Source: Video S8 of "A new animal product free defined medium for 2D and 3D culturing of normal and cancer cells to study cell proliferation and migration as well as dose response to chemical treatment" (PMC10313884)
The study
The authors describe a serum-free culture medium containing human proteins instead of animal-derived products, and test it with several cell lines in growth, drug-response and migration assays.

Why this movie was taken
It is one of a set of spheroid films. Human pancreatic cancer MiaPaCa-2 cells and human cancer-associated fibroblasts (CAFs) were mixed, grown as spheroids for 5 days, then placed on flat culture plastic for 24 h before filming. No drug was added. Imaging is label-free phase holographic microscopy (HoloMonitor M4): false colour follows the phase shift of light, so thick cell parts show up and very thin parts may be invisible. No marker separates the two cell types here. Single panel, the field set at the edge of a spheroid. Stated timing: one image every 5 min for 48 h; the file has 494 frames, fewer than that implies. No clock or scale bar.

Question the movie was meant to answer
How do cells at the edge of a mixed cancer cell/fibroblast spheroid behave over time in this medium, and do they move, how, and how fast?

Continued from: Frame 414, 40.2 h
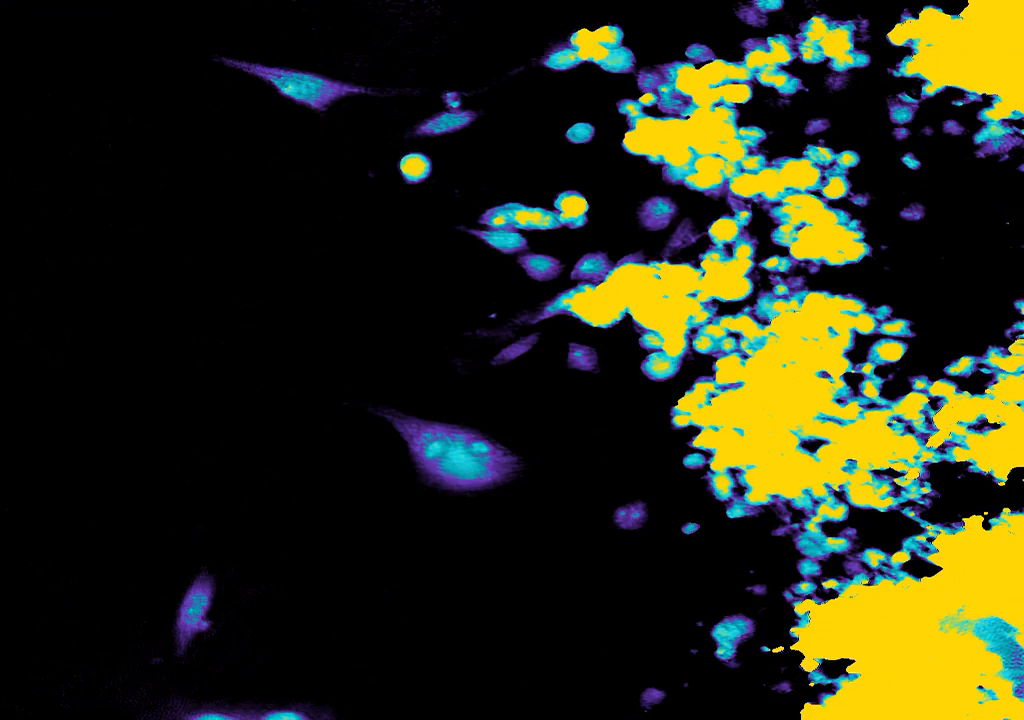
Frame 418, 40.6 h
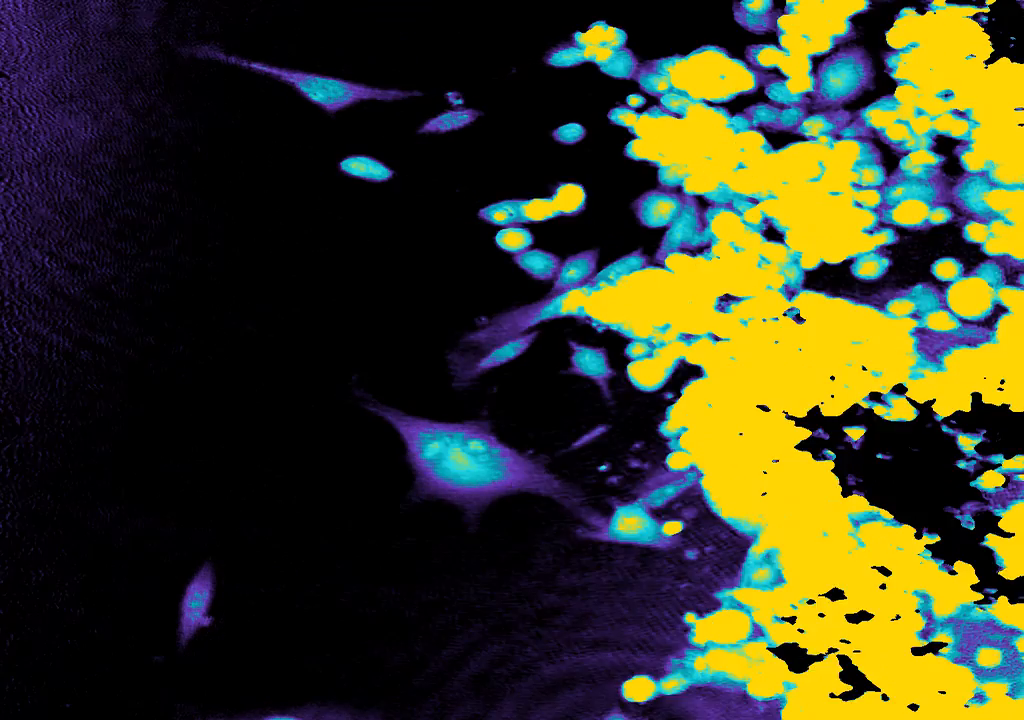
The small rounded cell beyond the outpost makes its fastest move yet. It jumps over a cell diameter outward, mostly between 40.3 and 40.4 h, as it elongates and becomes thinner, then stops. More than a diameter in about five minutes is probably too fast for crawling on strong adhesions; amoeboid movement fits, as does a loosely held cell slipping. Within the outpost, a flat pointed cell pulls in its tip and thickens into a small sphere from about 40.4 h, consistent with mitotic entry or detachment. The farthest scout extends its outer tip while its body slides back, as if stretched between two anchors.

The spheroid edge scarcely moves. A baseline jump at 40.5 h creates most of the apparent fusion and the dark holes. It also exposes thin cytoplasm: the big cell has scalloped side lamellae, and its tail reaches a spread cell near the spheroid, so it is still stretched between its front and the rim. The mid-rim's leading lamella is likewise broader than it appeared.

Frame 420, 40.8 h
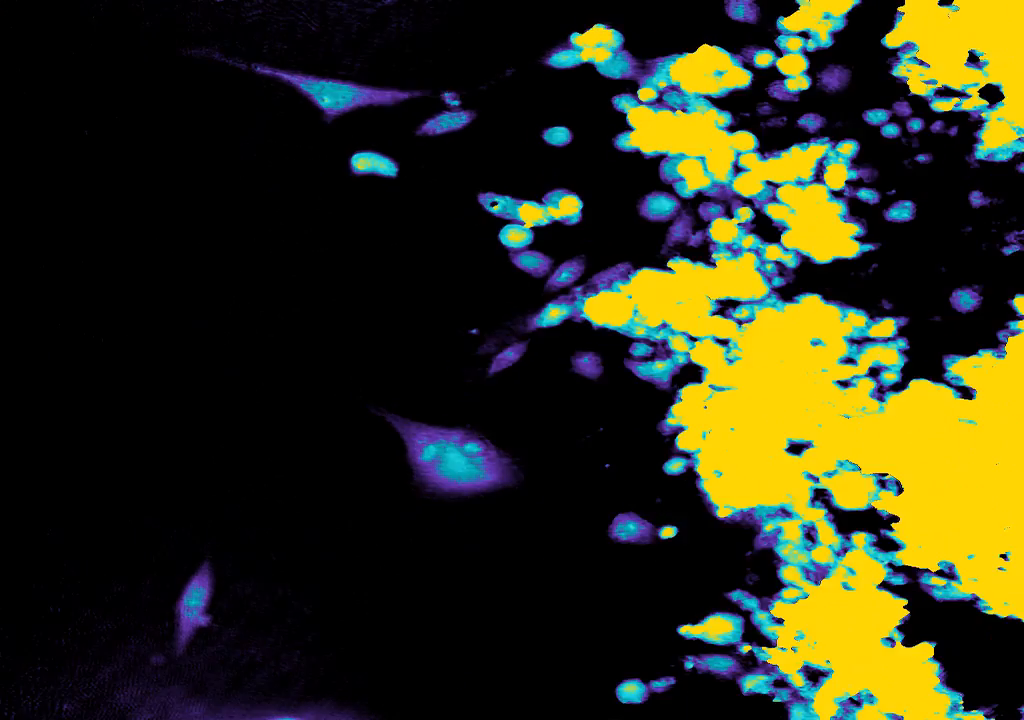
The spheroid barely moves in these roughly ten minutes, and only loosely attached cells shift. The small unspread cell beyond the outpost keeps the ground it gained, bending into a bean shape and drifting slightly back. A rapid relocation followed by reshaping still fits either amoeboid movement or weak anchorage. Another small rounded cell behind it moves outward by about half its diameter. The farthest scout's body slides farther back and becomes more triangular while its outer tip stays put, consistent with continuing contraction against an anchored process. The small sphere in the outpost persists without cleaving, so mitosis remains unresolved.

The phase baseline rises at 40.7 h, then falls by 40.8 h, so the mass's apparent break-up into separate cells is not real dispersal. The big cell's tail and scalloped lamellae vanish in that same step while its body stays in place, so they have probably only become invisible. The filled and displaced dark areas inside the spheroid likewise support a measurement limit rather than true gaps.

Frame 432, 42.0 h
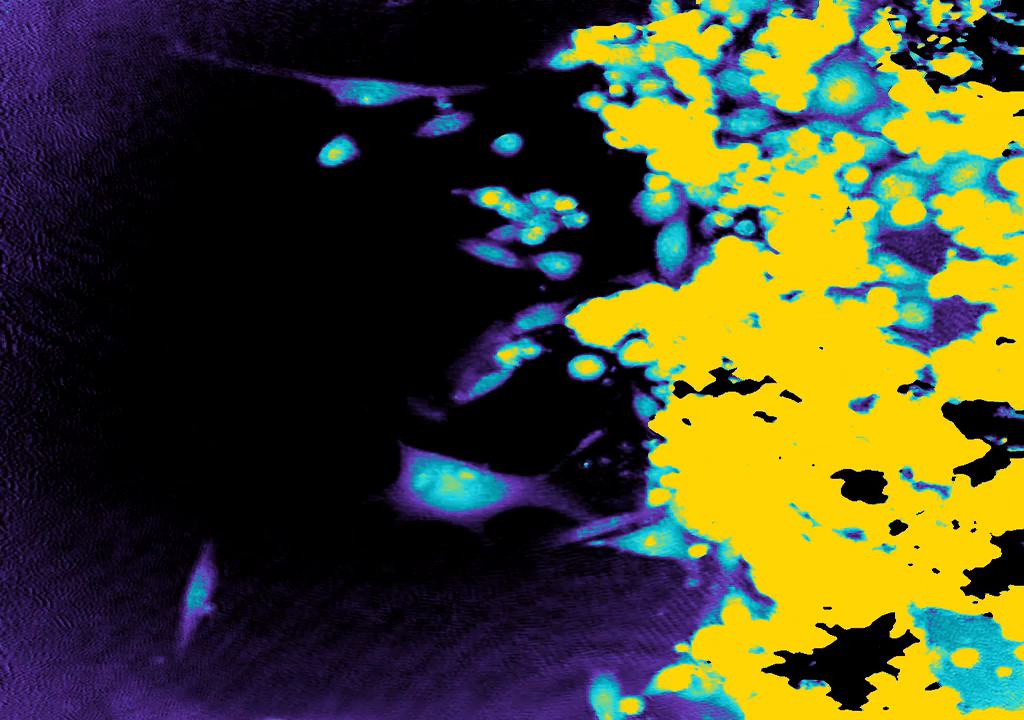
The fastest movers are again the small, weakly attached cells. The unspread cell beyond the outpost holds its place until about 41.4 h, then shifts outward by most of its diameter, while the round cell behind it drifts steadily out by one to two diameters. Repeated relocation without visible spreading favours amoeboid movement, though a passive slide is possible.

The farthest scout's body keeps sliding back until about 41.4 h, becoming slimmer, then halts with its outer tip still anchored, probably because tension from its two ends balances. The outpost's stacked dense cells open into several unequal lobes within about five minutes at 40.9 h, which fits unstacking, blebbing or fragmentation better than one division. The small sphere beside them differs: after about half an hour rounded it becomes two similar bodies by 41.0 h, a probable division, and both settle among the lobes by 41.4 h without visibly flattening. A spindle cell beside them crawls outward.

The big cell shifts sideways and apparently retracts its outer point after 41.8 h; its tail and scalloped lamellae reappear, supporting their persistence while unseen. The spheroid edge gains at most about half a cell width; the larger fusion and break-up follow the unstable phase baseline.

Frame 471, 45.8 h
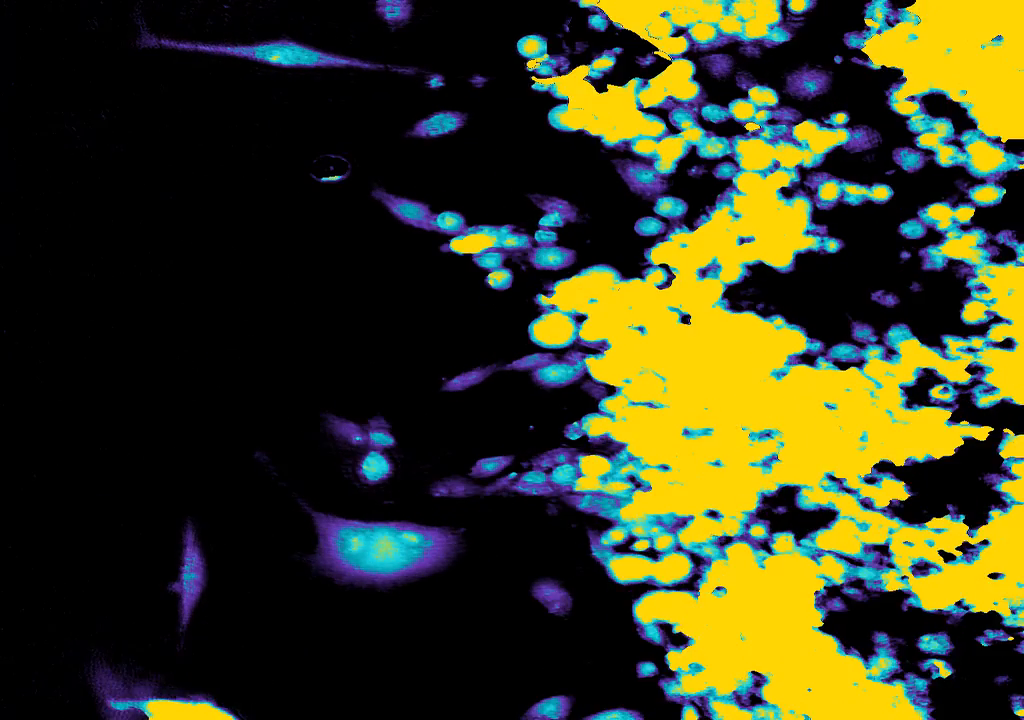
Single-cell escape dominates again. By 44.5 h the big cell's broad tail has parted from a thin spindle cell lying behind it, but a fine strand still reaches the rim in raised-baseline views up to 45.5 h, so release is not complete. It travels about half a body length, mostly after 43.8 h. A flat cell with small thick bodies leaves mid-rim toward it, fastest before 42.6 h, and small spindle cells stream from the rim behind it.

The scout with the long process slides outward, mostly by 42.6 h, and its tip extends, so that process leads again. A spindle cell crawls steadily out of the outpost. Behind it a thick chain of two or three bodies swings through wide arcs, outward at 43.7 h, toward the rim at 45.0 h and outward again by 45.5 h, with one end near the same flat cells. Passive swinging on a tether fits better than crawling. A flat cell in its path becomes a sphere by 45.4 h and two bodies by 45.8 h, a probable division.

The unspread cell beyond rocks back and forth with little net gain, so loose anchorage now fits better than amoeboid migration; its hollow outline at 45.8 h may be a phase error. Its round neighbour settles at the spindle cell's rear. The mid-rim mass gains roughly one or two cell widths.

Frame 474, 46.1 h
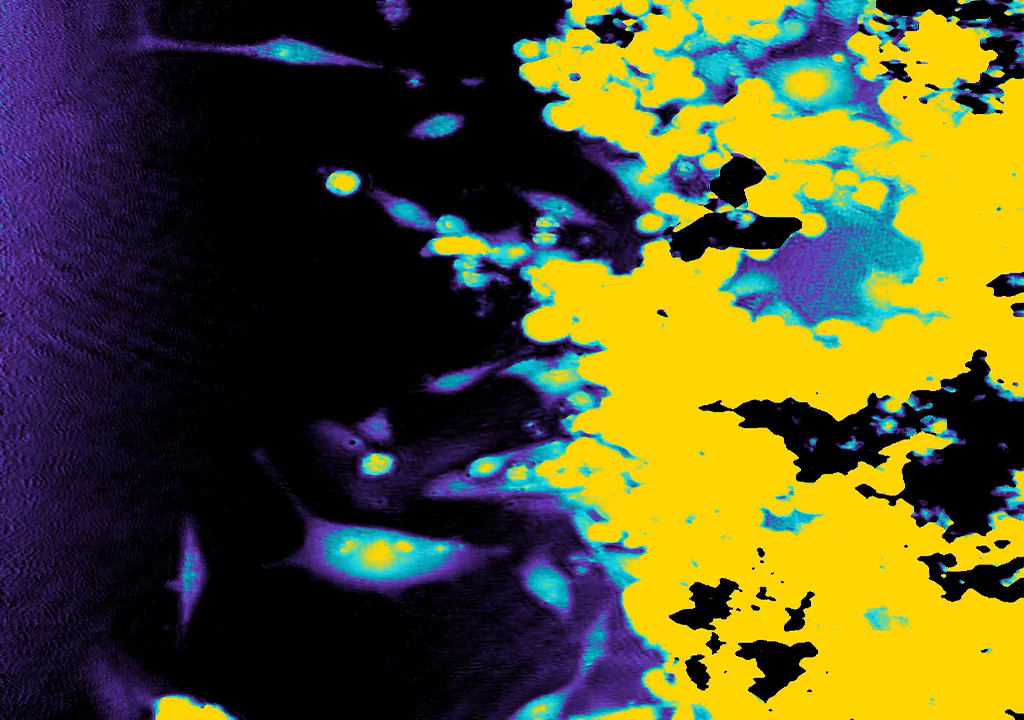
The spheroid rim hardly advances in these roughly 20 minutes; its apparent fusion and shifting holes follow the phase baseline. The raised baseline also exposes thin cytoplasm and spindle cells along the lower rim, so the living edge reaches beyond its thick bodies.

The big detached cell's fine strand toward the rim stands out at 45.9 h and is reduced to a stub by 46.0 h. Only a pointed rear lamella remains at 46.1 h, with thin processes reaching outward. This fits recoil of a retraction fibre snapping free of its rear anchor.

At the outpost, the two bodies that replaced the rounded cell become small irregular lobes by 46.0 h. Vigorous blebbing after division could do this, but fragmentation is possible, and the thick chain swings across them, so their fate cannot be followed. The round cell that had settled behind the outgoing spindle cell stays there intact.

The unspread cell beyond it regains a dense, round profile by 45.9 h, confirming that its hollow outline was a phase error, and drifts about half a diameter, again suggesting weak anchorage.

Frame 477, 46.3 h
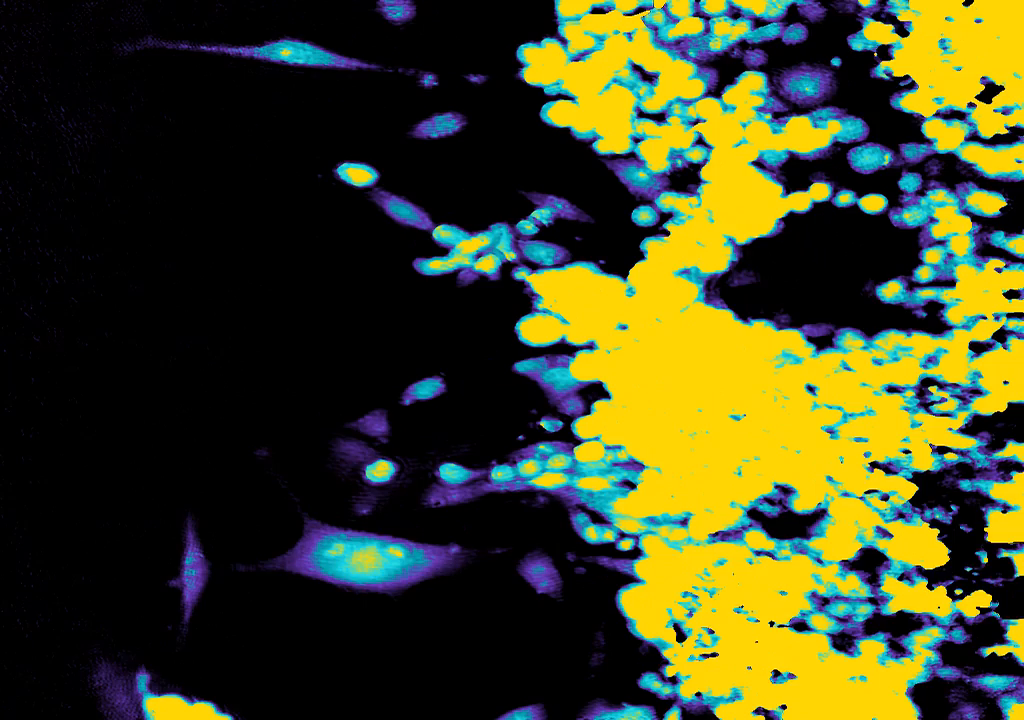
Cells at the mid-rim are still letting go of the spheroid one at a time, while the spheroid edge itself stays put. A spindle cell whose tail reached the rim is free by 46.2 h, when the raised phase baseline would still show thin links. It then shortens into an oval about half a body length farther out, as expected when contractility pulls in a released rear. Below it, a small rounded cell slips outward about one body length, mostly in the last five minutes.

The big cell creeps outward; its upper process fades while another lengthens, probably a change of front. The outpost's lobes rearrange into a branched cluster without clear daughters, and the unspread cell elongates and drifts back about half a diameter, again suggesting weak anchorage.

The large opening in the upper mass keeps its scalloped border and follows the background as the baseline shifts, so it is probably a real cell-poor gap; I was too broad in treating all interior gaps as artefacts.

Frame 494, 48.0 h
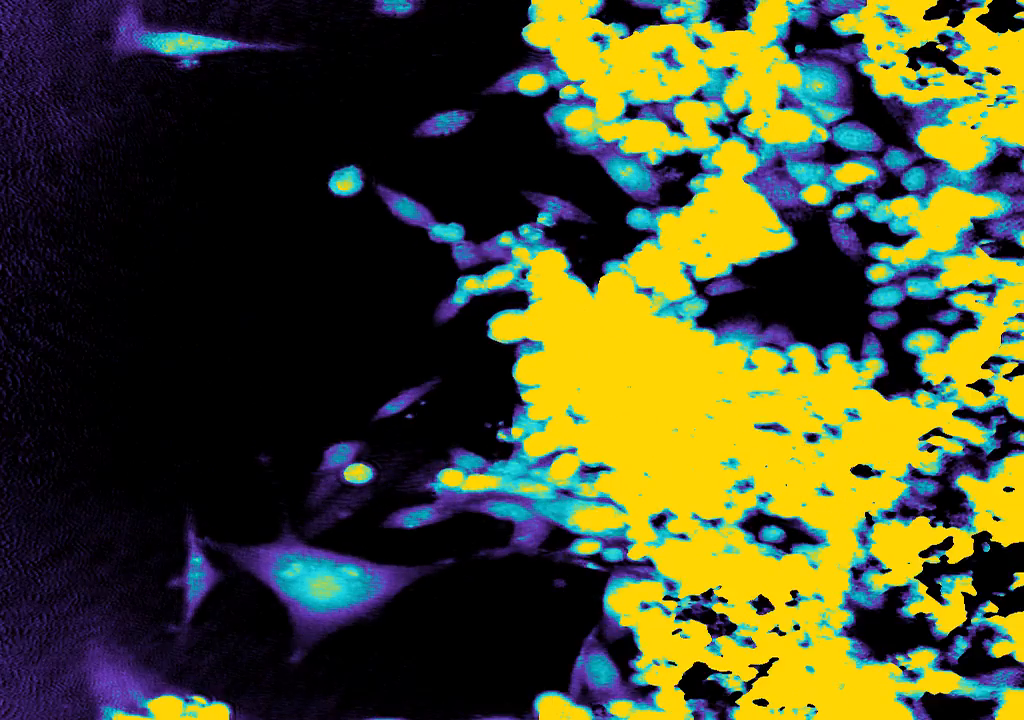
The farthest scout completes a full crawling step: protrude, anchor, release the rear, then pull the body forward. Its rear process shortens abruptly between 47.1 and 47.4 h, and its body then accelerates about one body length to the tip that had stayed anchored, which now spreads into a lamella. Contractility working against rear adhesion probably explains its long back-and-forth stall.

The big cell creeps outward by a fraction of its length and broadens into several points, one nearly touching the spindle cell ahead. A strand from its rear reaches the rim at 48.0 h, so either its release was incomplete or a thin neighbour bridges the gap.

The mid-rim mass gains about one or two thick-cell widths, overriding a thin cell and meeting the outpost's trailing side by about 47.3 h. The outpost's thick chain keeps bending but stays linked and gives no clear daughters. A spread cell emerges from the lower rim, and elongated cells enter the interior gap, supporting real open space. The movie ends with collective advance and intermittent single-cell escape still coexisting.

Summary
The mixed spheroid spreads onto plastic in two ways: as a piled-up, cohering mass, and by shedding cells that crawl alone. Through about 18 h, spindle and polygonal cells leave in loose streams, advancing, stalling and sometimes turning back. Between about 19 and 24 h, two front cells round up and are replaced by flattening pairs, so growth accompanies migration; two more probable divisions follow at the outpost at 41.0 and 45.8 h. From about 21 h the thick spheroid body enters view. By 30 h it has overtaken scouts and rounded cells, nearly stalls between about 33 and 37 h, then resumes until the end. Traction by rim cells, cell-cell contacts and growth probably drive this spreading, but none was measured. A very large cell leaves the rim at 33-34 h and crawls outward until the end. At 47-48 h the farthest scout shows the crawling cycle clearly: anchored tip, rear release, body pulled forward. Unstable phase baselines after about 31 h exaggerate fusion and break-up within the mass.

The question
Partly answered. Cells do move, both collectively and singly, by mesenchymal-like crawling (frames at 24.1, 37.8, 42.0 and 48.0 h). The mass front gains roughly a dozen small-cell diameters from 24.1 to 48.0 h, about half a diameter per hour. The big cell covers nearly one per hour from 37.8 to 48.0 h, and a cohering lower cluster about two per hour at 30-33 h. Most other cells are intermittent; small unspread cells can shift a diameter within minutes (40.3-40.4 h). Absolute speeds are unavailable without a scale bar. A companion 72 h film has exactly one image per 5 min; if this one does too, it spans about 41 h and rates are about 17% higher. The movie cannot separate MiaPaCa-2 from CAFs, or show whether this medium causes the behaviour, without a comparison.

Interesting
1. The big cell stays large and trails a tail or fine strands while migrating. It could be a CAF, a polyploid cancer cell or a fusion product, perhaps guiding the spindle cells behind it. Very large cells also appear in the companion film of MiaPaCa-2 spheroids without CAFs, and large MiaPaCa-2 cells are described elsewhere (PMC4756684), so size does not make it a CAF. Its size and movement are clear; identity and guidance are guesses. Label each population differently, stain DNA, and ablate the cell.

2. Rounded cells relocate without visible spreading, some apparently travel within advancing chains or clumps, and after about 42 h a thick chain at the outpost swings back and forth from one end. Amoeboid motility, weak anchorage or passive transport could explain this; the swinging favours a loose tether. I am confident of the movements, not the mechanism. Image actin and adhesions, inhibit ROCK, and vary matrix coating and flow.

3. The outpost's thick cell thins briefly at 7-8 h, otherwise stays compact to 28 h, becomes lobed at 28.3 h just as an attached thin cell snaps into a ball, and opens into several unequal bodies at 40.9 h. Stacked or engulfed cells, failed mitosis or cell death are possible; newly arrived and dividing neighbours confuse its later history. Confidence is low. Follow histone and caspase reporters in separately labelled cells.

